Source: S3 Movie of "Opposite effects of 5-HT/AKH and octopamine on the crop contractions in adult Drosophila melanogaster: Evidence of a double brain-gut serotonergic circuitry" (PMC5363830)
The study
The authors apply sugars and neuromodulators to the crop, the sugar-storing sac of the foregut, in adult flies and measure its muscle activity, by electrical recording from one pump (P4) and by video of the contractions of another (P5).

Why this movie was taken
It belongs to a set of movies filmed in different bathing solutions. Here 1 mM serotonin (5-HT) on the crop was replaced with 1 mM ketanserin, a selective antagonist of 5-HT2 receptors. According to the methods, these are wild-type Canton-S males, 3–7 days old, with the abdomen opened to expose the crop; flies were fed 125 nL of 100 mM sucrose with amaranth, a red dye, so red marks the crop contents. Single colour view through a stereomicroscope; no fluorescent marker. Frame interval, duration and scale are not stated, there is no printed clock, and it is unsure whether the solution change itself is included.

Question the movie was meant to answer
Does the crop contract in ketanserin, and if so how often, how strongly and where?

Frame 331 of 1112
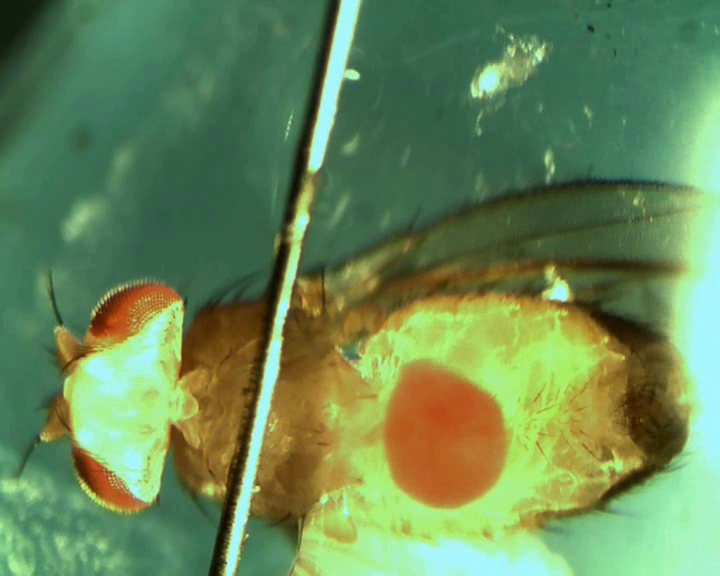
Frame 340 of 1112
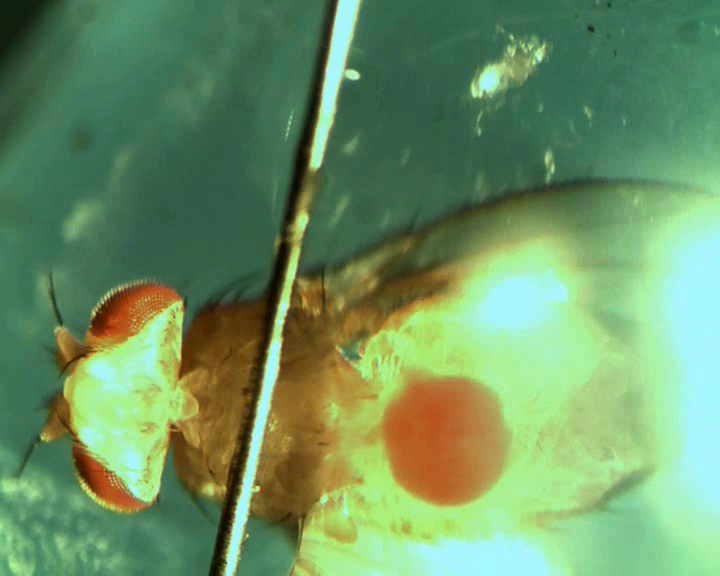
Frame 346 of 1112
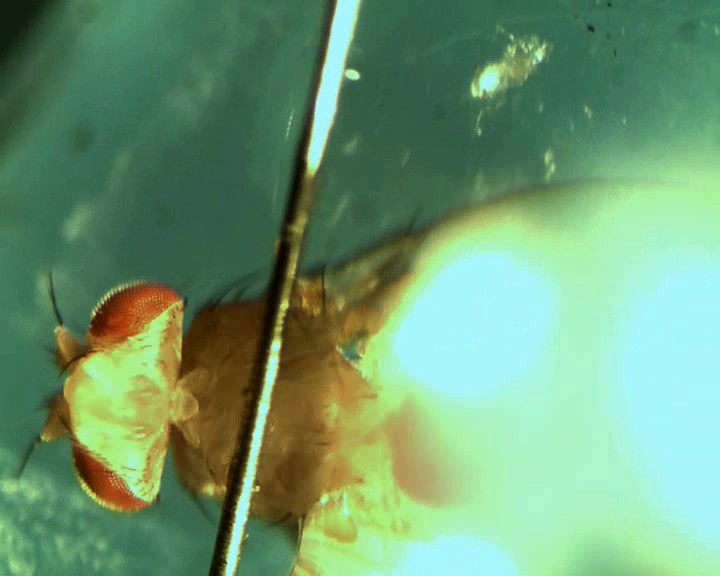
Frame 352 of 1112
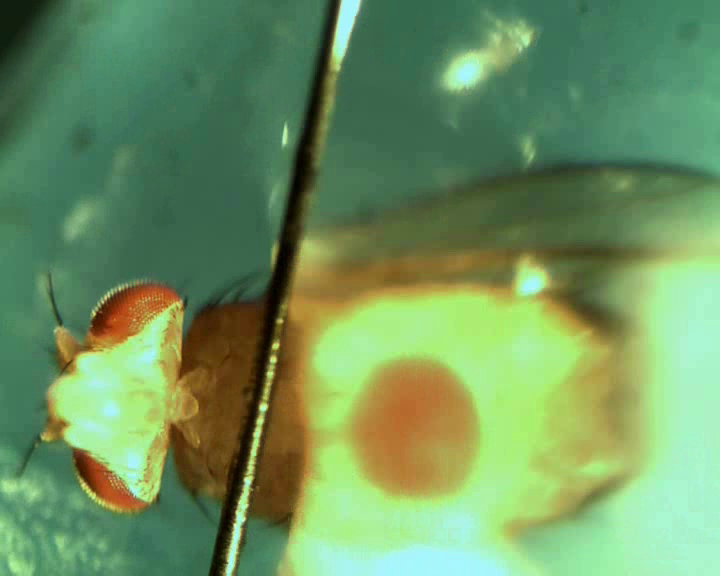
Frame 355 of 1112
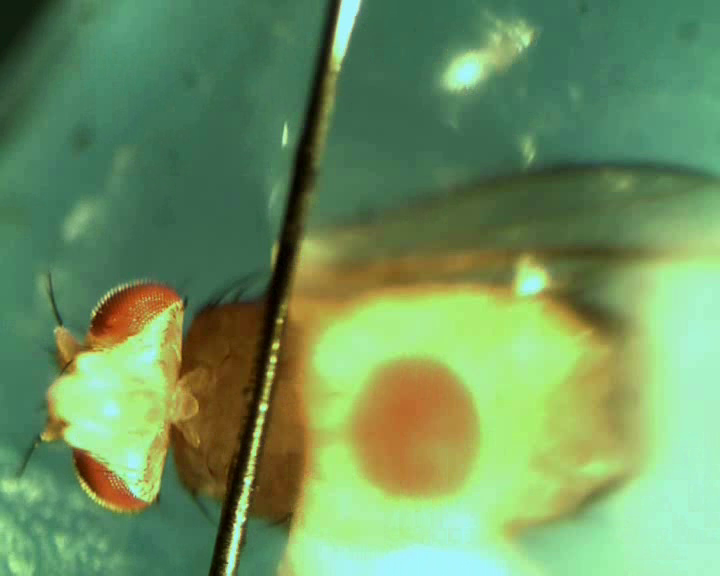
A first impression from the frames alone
The crop stops within about one squeeze interval of the exchange, with no visible run-down. Full-depth squeezes continue through repeated passes of the tool (277-299, 305-319 and 321-343). When the sac is uncovered at 352 the dent has gone, and no further flank squeeze appears. At the earlier pace of two flank squeezes per roughly 40-frame cycle, the next was due within about 20-40 frames. No series of weaker or rarer squeezes is seen, although one could have been hidden at 344-351. Washout followed by drug entry would be expected to give some fading. A step-like stop suggests very shallow receptor access, a rhythm with a threshold that switches off as a whole, an off-target action of 1 mM ketanserin on muscle excitability, or a mechanical effect of the exchange.

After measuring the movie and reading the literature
Fly crop stops squeezing straight after ketanserin swap
In the one filmed swap of serotonin for ketanserin, a fly's food-storage sac apparently relaxed from one last squeeze and then showed none for the rest of the movie while the mouthparts kept moving, which matches the near-silence the authors already report and does not reveal why the stop is so sharp.

One fly and one swap are on film, and the controls that would identify a cause (serotonin to saline, serotonin to serotonin, washout, doses) are not. What follows is therefore a description with a likely cause taken mostly from the paper's own counts.

Under serotonin the sac's two flanks are squeezed in alternation, each about every 40 frames. Fifteen dents were counted in frames 1-339, with no trend in depth, and a further upper dent is under way as the tool arrives. From 361 to the end, 750 frames, none is found on either flank. Earlier squeezes added to the quiet trace are recovered in 19 of 19 trials down to 3.6 px deep, but in 7 of 19 at 1.5 px and none at 0.7 px. So full squeezes have ended; very weak ones cannot be ruled out, and a wobble of about 1 px does appear after 850.

The first reader thought the sac was at rest when uncovered. It is not. Its lower edge starts about 16 px drawn in at 353 and moves out over 20-40 frames, within the range of eight earlier relaxations. A lower squeeze was due between 345 and 363. One last squeeze hidden by the tool is likely; re-settling of the tissue is the alternative.

Evidence against a strong reading matters. The unstimulated crop in S1 pauses for 206-306 frames depending on the threshold, and S2 opens with 240 nearly quiet frames. A sharp end is thus ordinary, and only the length of the silence, 2.5-3.6 times the longest S1 pause, is unusual. S2 shows that an exchange can be followed by squeezing within about 65 frames, but that crop was quiet beforehand and received a stimulant, so it is an imperfect sham. The proboscis keeps beating, so the fly was alive; its interval across the covered gap is 28 frames, slightly short, so a small or whole-cycle cut is not excluded.

The paper already reports that ketanserin virtually silences this pump (Fig 7A, n=11) and implies counting in the first minute. Its octopamine trace stops just as abruptly (Fig 6A). Honeybee crops slowed or stopped under a mixture containing ketanserin. Ketanserin had no effect on cloned Drosophila 5-HT2B, so the receptor route is open; 5-HT2A was not checked.

What remains new is small: in 1 of 1 filmed swaps the stop comes within about one cycle. Whether it reflects receptor block, an off-target effect, lost serotonin drive or handling is untested.

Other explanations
1. Loss of 5-HT drive, then a natural basal pause (15% for the whole 750 frames; more for the first 200-300). For: S1 pauses of 206-306 frames and S2's quiet first 240 frames, with bursts that can end abruptly. Against: 750 frames is longer than any seen. This means the sharp onset alone says little about ketanserin.
2. Mechanical or thermal shock of exchange (15%). For: stop coincides with tool contact and refraction change. Against: S2 resumes soon after its exchange; Methods state fresh-saline swaps were tested for this artefact. No sham on film.
3. Edited gap hiding a run-down (10%). For: largest frame step at 351-353; the proboscis interval across it is a little short. Against: no large phase jump; sac still moving out at 353.
4. Mechanical re-settling rather than a last squeeze at 353-391 (30%; concerns only that detail). For: coincides with refilling. Against: lower flank only, at the due time, ordinary size and time course; S2 settles differently.
5. Off-target block of excitability by 1 mM ketanserin (a route within the main explanation, about 25-30%). For: ketanserin about 3/min lies below basal 18.8; no effect on cloned Drosophila 5-HT2B. Against: 5-HT2A not checked; endogenous 5-HT tone would also allow a fall below basal.
6. Shallow receptor access or threshold switch: not separable from the others in this movie.

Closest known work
Nearest: PMC5363830 (source, opened): same preparation, drug and silencing; left as new is only the timing of the stop in its own movie (about one cycle, with a probable last relaxation), n=1.
PMC3969292 (honeybee, passages opened): methiothepin plus ketanserin slowed or stopped crop contractions; counting began 1 min after exchange, so sharpness unresolved.
PMC3841069 (Phormia, passages opened): channel blockers lower crop-lobe rate; no ketanserin.
PMC5681264 (D. suzukii, passages opened): myosuppressin reversibly inhibits crop contractions; other ligand.
PMC5425475 (Dm5-HT2B, passages opened): ketanserin without effect on this receptor in cells.
PMC4436800 (Rhodnius, passages opened): ketanserin inhibits cloned 5-HT2b but not heart acceleration.

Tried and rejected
First colour threshold failed after the swap (pale patch cut out of the sac); replaced by one threshold per part and outlines checked. Wing-spot and debris registration rejected: imposed shifts of 2 and 5 px were not recovered; the lower margin recovered 1.7 and 4.6. Absolute edge positions across 343-353 not used, because refraction changes (debris and wing shift about 20-24 px, head 0.2 px). My earlier statements that the silence is over four times the longest basal pause, and that the proboscis rhythm shows no phase jump, did not survive a check and are narrowed. S2's outline was clipped at its rear edge before the swap, so only its flanks were used. No usable proboscis rhythm in S2. Real time is not claimed: playback rate unknown.

